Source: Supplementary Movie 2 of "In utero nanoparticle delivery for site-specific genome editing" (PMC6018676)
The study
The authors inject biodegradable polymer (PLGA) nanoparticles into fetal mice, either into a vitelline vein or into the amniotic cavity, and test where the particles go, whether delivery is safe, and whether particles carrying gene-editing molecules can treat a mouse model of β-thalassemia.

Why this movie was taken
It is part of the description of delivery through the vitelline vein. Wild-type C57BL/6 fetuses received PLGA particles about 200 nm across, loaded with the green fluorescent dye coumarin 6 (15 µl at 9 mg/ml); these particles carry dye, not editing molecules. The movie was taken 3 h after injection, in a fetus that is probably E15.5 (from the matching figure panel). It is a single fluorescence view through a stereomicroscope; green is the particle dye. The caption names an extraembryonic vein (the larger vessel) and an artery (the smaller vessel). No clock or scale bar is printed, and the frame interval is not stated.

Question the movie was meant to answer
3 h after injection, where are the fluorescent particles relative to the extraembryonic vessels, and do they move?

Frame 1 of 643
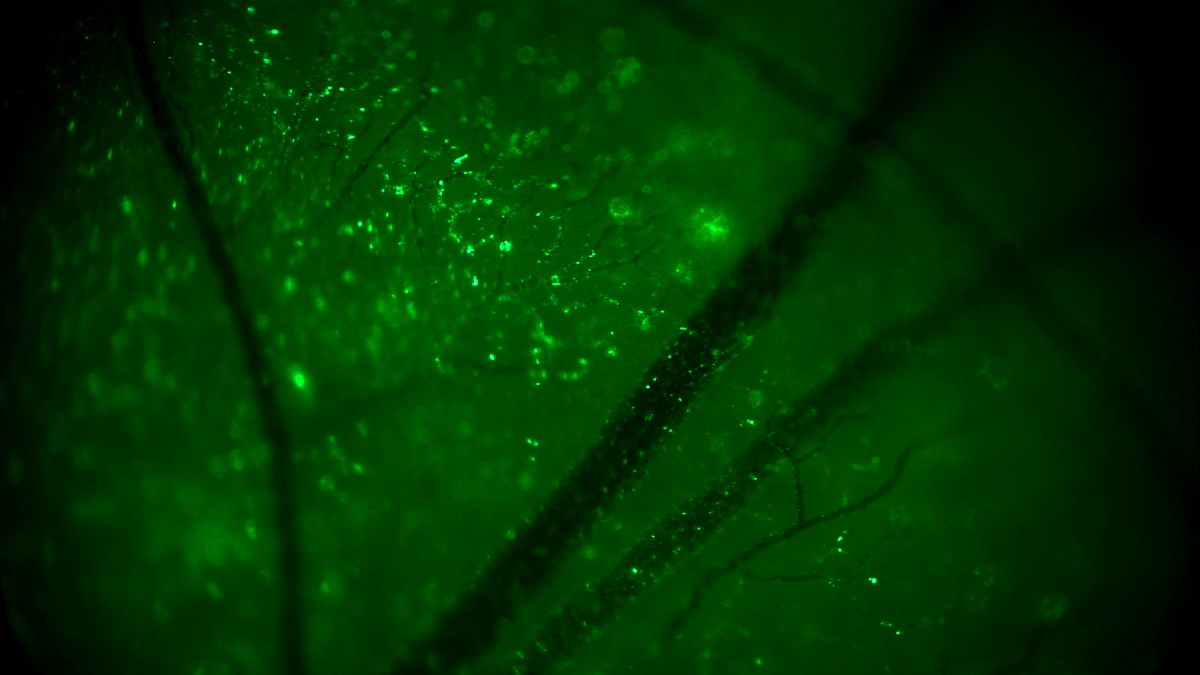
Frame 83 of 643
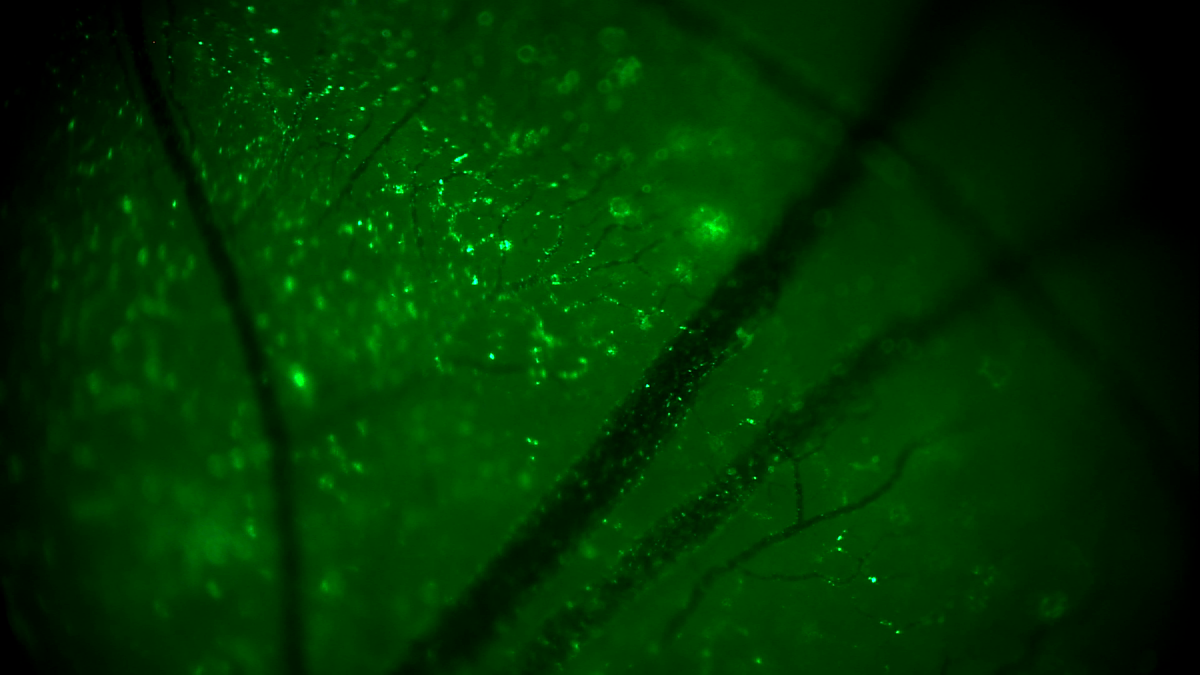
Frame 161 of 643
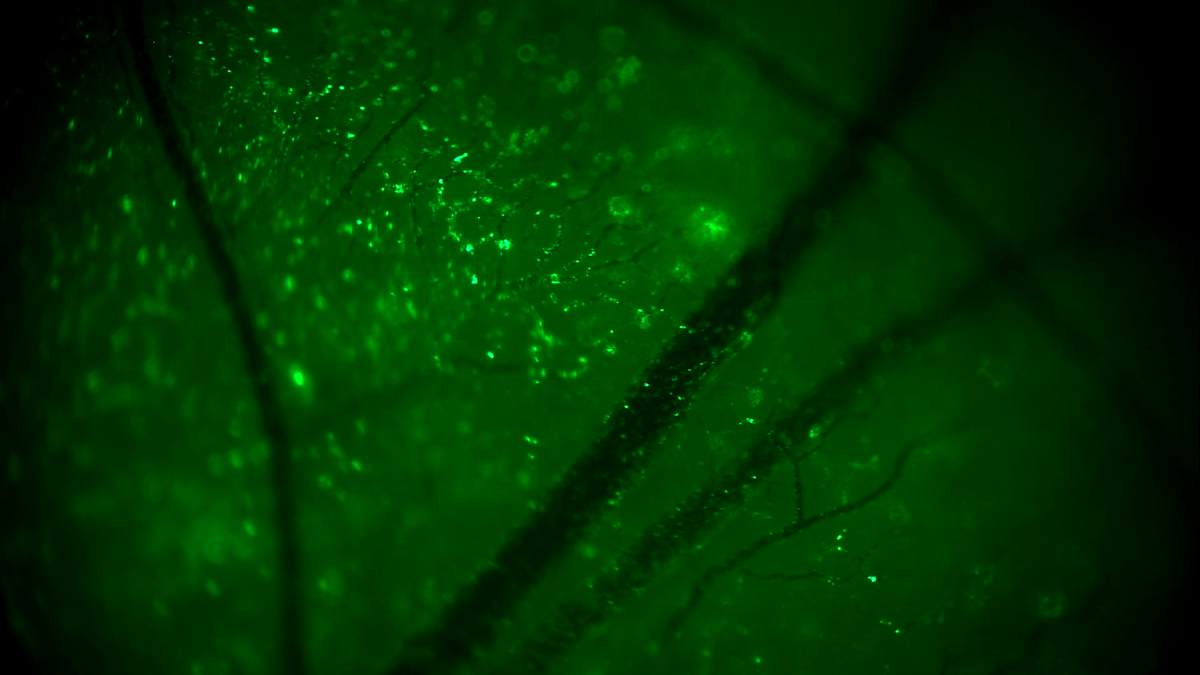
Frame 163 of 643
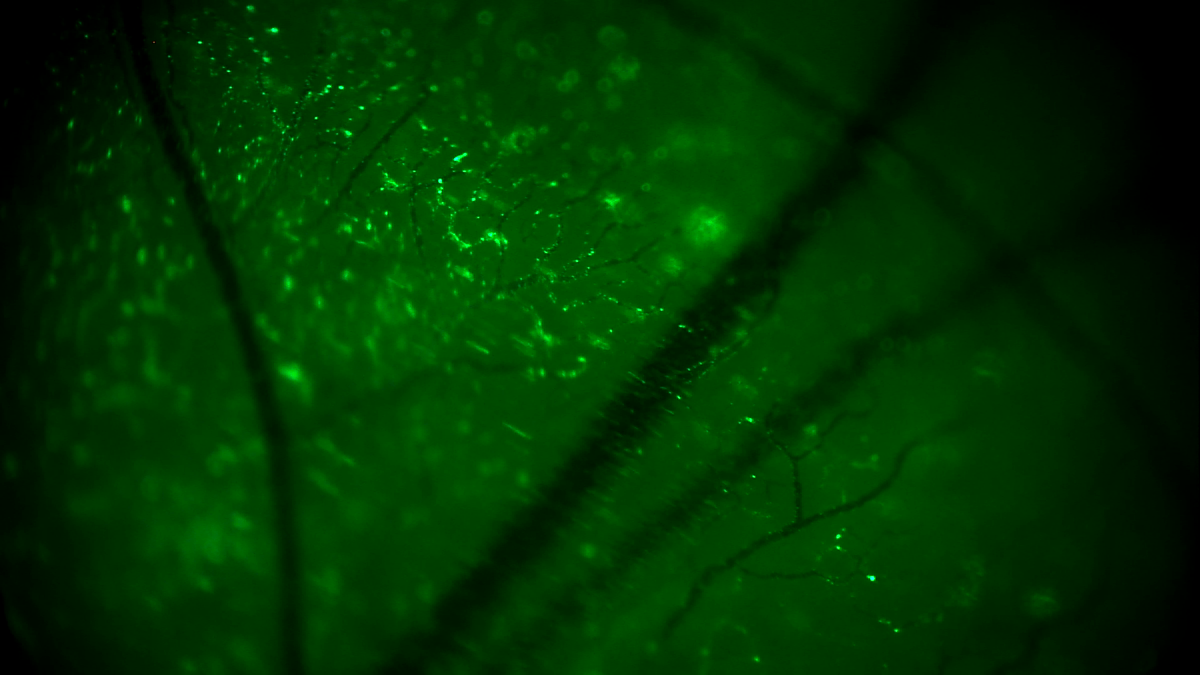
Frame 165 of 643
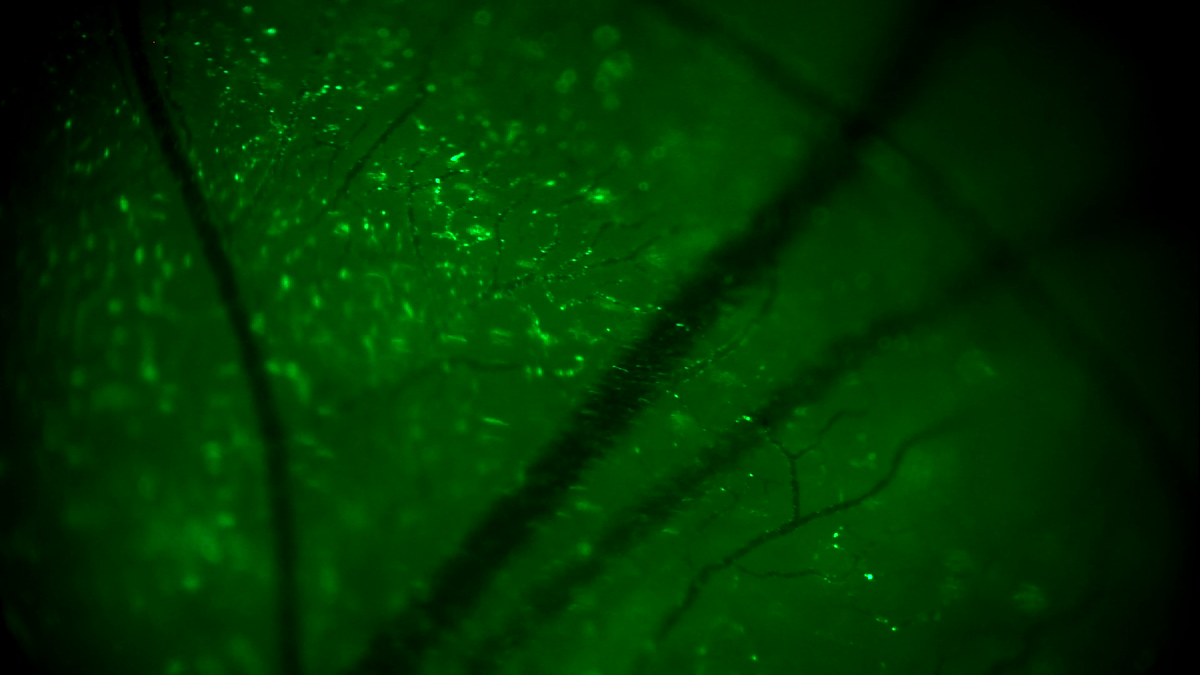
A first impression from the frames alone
Blood-filled small vessels in a separate layer carry fixed beads, possibly maternal uterine vessels. Seen: the fine branches are dark like blood vessels, are lined by puncta, and stay nearly still through both large slides while the vein, artery and clusters move. The small tree beside the artery also shifts much less than the artery. The beads hold their pattern, and no clear stream of cargo like that in the central pair appears inside these branches. Inference: this layer may not be part of the same fetal vascular bed. If it is uterine wall, the beads could be particles spilled at injection and taken up by perivascular cells, particles that crossed from fetus to mother, or native autofluorescence. Each reading matters for the specificity of the delivery route. An outer fetal membrane loosely coupled to the bed remains possible.

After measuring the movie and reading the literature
Many fixed green specks lie outside fetal circulation
Most fixed green specks tested in this movie move with a separate tissue layer instead of with the fetal yolk-sac vein and artery; the layer lies in front wherever this could be tested and is probably the mother's uterine wall, but what the specks are is not known.

The decisive tests cannot be run on this material: maternal blood is not labelled, no uninjected uterus is shown, and the uterine wall is not sectioned. What follows is from one movie of one fetus.

Seen. The picture contains two tissues that slide over each other. In 2 of 2 slides, vein and clusters move tens of pixels at most while the small tree, beaded branches and broad left vessel move together by about 9 px or less. Of sharp puncta in the dense field, 75% of 307 and 69% of 305 follow the still layer, as do 64-73% in the two smaller regions; decoy shifts match 0-16%. A quarter to a third do not follow it, so this is a majority, not all.

The still layer lies in front where that could be tested. Of 28 stable peaks that vein or artery slid beneath, 22 kept their contrast while background fell to about two thirds; 5 dimmed or vanished. Removing near-duplicates leaves 18 of 24. Nearly all sit along one branch at the vein's edge, so depth of the dense field is inferred from shared motion. An earlier, less selective version was mixed.

Five of 5 sampled still-layer vessels show no moving cargo, with correlations like background, against clear flow in vein and artery. Spots of 5 grey levels would have been detected on the three lines tested; spots of 2 would mostly have been missed.

Not supported by number: that puncta line the vessels. The association was null in the dense field and weak around the tree. The ridge detector is poor for bead-covered branches, so lining remains an impression.

Inferred. In front of yolk-sac vessels the next vascular layer is uterine wall, and Methods mention an exposed uterus with no opening before delivery. I put uterus at about 75%; a fetal membrane is the main rival. The puncta may be spill at the puncture, native autofluorescence, or released coumarin 6, a documented weakness of this label. Fetal-to-maternal crossing is least likely: it is known in perfused human placenta, but maternal liver is dark at 3 h and no cargo moves here. Colour does not separate these.

The paper reports no maternal accumulation; the figures viewed show liver and whole-body images, not uterine wall. Its Fig. 1a includes these puncta without comment. Circulation in the named vein and artery stands. The modest lesson is that fixed green puncta in this view should not be counted as particles in fetal circulation without an uninjected uterus and a vessel label.

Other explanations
1. Native autofluorescence of uterine cells or deposits, about 30%: no uninjected uterus is shown; untreated fetal organs and maternal liver are largely dark; colour cannot decide.
2. Coumarin 6 released from particles and collected by cells, about 15%: leakage is documented, but there as diffuse background, not puncta.
3. Particles that crossed from fetal to maternal blood, about 5%: fetal-to-maternal bead transfer is reported in perfused human placenta; against it, maternal liver dark at 3 h, whole mother dark after delivery, no cargo in 5 of 5 still-layer vessels. (Remaining 5%: other sources.)
4. Still layer is a fetal membrane or second yolk-sac fold, with trapped delivered particles, about 20% overall: not excluded, no maternal label; against it, independent sliding, front position, no cargo.
5. Fetal skin behind the yolk sac, under 5%: contradicted by 22 of 28 peaks; 5 of 28 go the other way and could be deeper or moving features.
6. Dust, reflection or hot pixels: rejected, since the pattern moves 8-9 px with the dark vessel tree.

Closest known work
PMC6018676 (opened): the source; shows circulating particles and reports no maternal accumulation. New relative to it: fixed puncta in this movie mostly move with another layer.
PMC7858264 (opened), nearest for anatomy: yolk-sac vessels are exposed by incising uterine muscle; imaging through the wall is also mentioned. Same: uterine wall covers yolk sac. Differs: no fixed particle-like puncta on it.
PMC8399891 (opened), nearest for the label: coumarin 6 leaks from PLGA particles in vivo while bound Cy5.5 stays in retinal vessels. Same dye and polymer; signal there is diffuse.
PMC4671239 (opened), nearest for the most novel reading: polystyrene beads cross perfused human placenta more from fetus to mother. Differs in particle, species, setting.
PMC13142468 (abstract opening only, preprint): uterine window cut to reach the vitelline vein at E12.5.
PMC5460222 (abstract opening only): maternal injection in rats, opposite direction.
What is left as new: only that a fluorescence view used to show fetal circulation contains a second, front layer with fixed signal of unknown origin, in one movie.

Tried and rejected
Vessel-lining statistics: null in the dense field, significant at 1 of 3 thresholds in the tree region; claim withdrawn to a visual impression. First depth test over all 740 detected peaks was confounded (26 of 65 unsaturated above 0.85); repeated with stable peaks only. First artery kymograph ran off the lumen, redrawn in a check. Wide-radius punctum matching gave false matches, replaced by a decoy-controlled test. Blue/green ratio uninformative. Crossing vessel at upper right and left-joining branch could not be assigned. Companion movies could not test beads. Searches on uterine autofluorescence, vitelline spill and perivascular uptake gave no direct match.

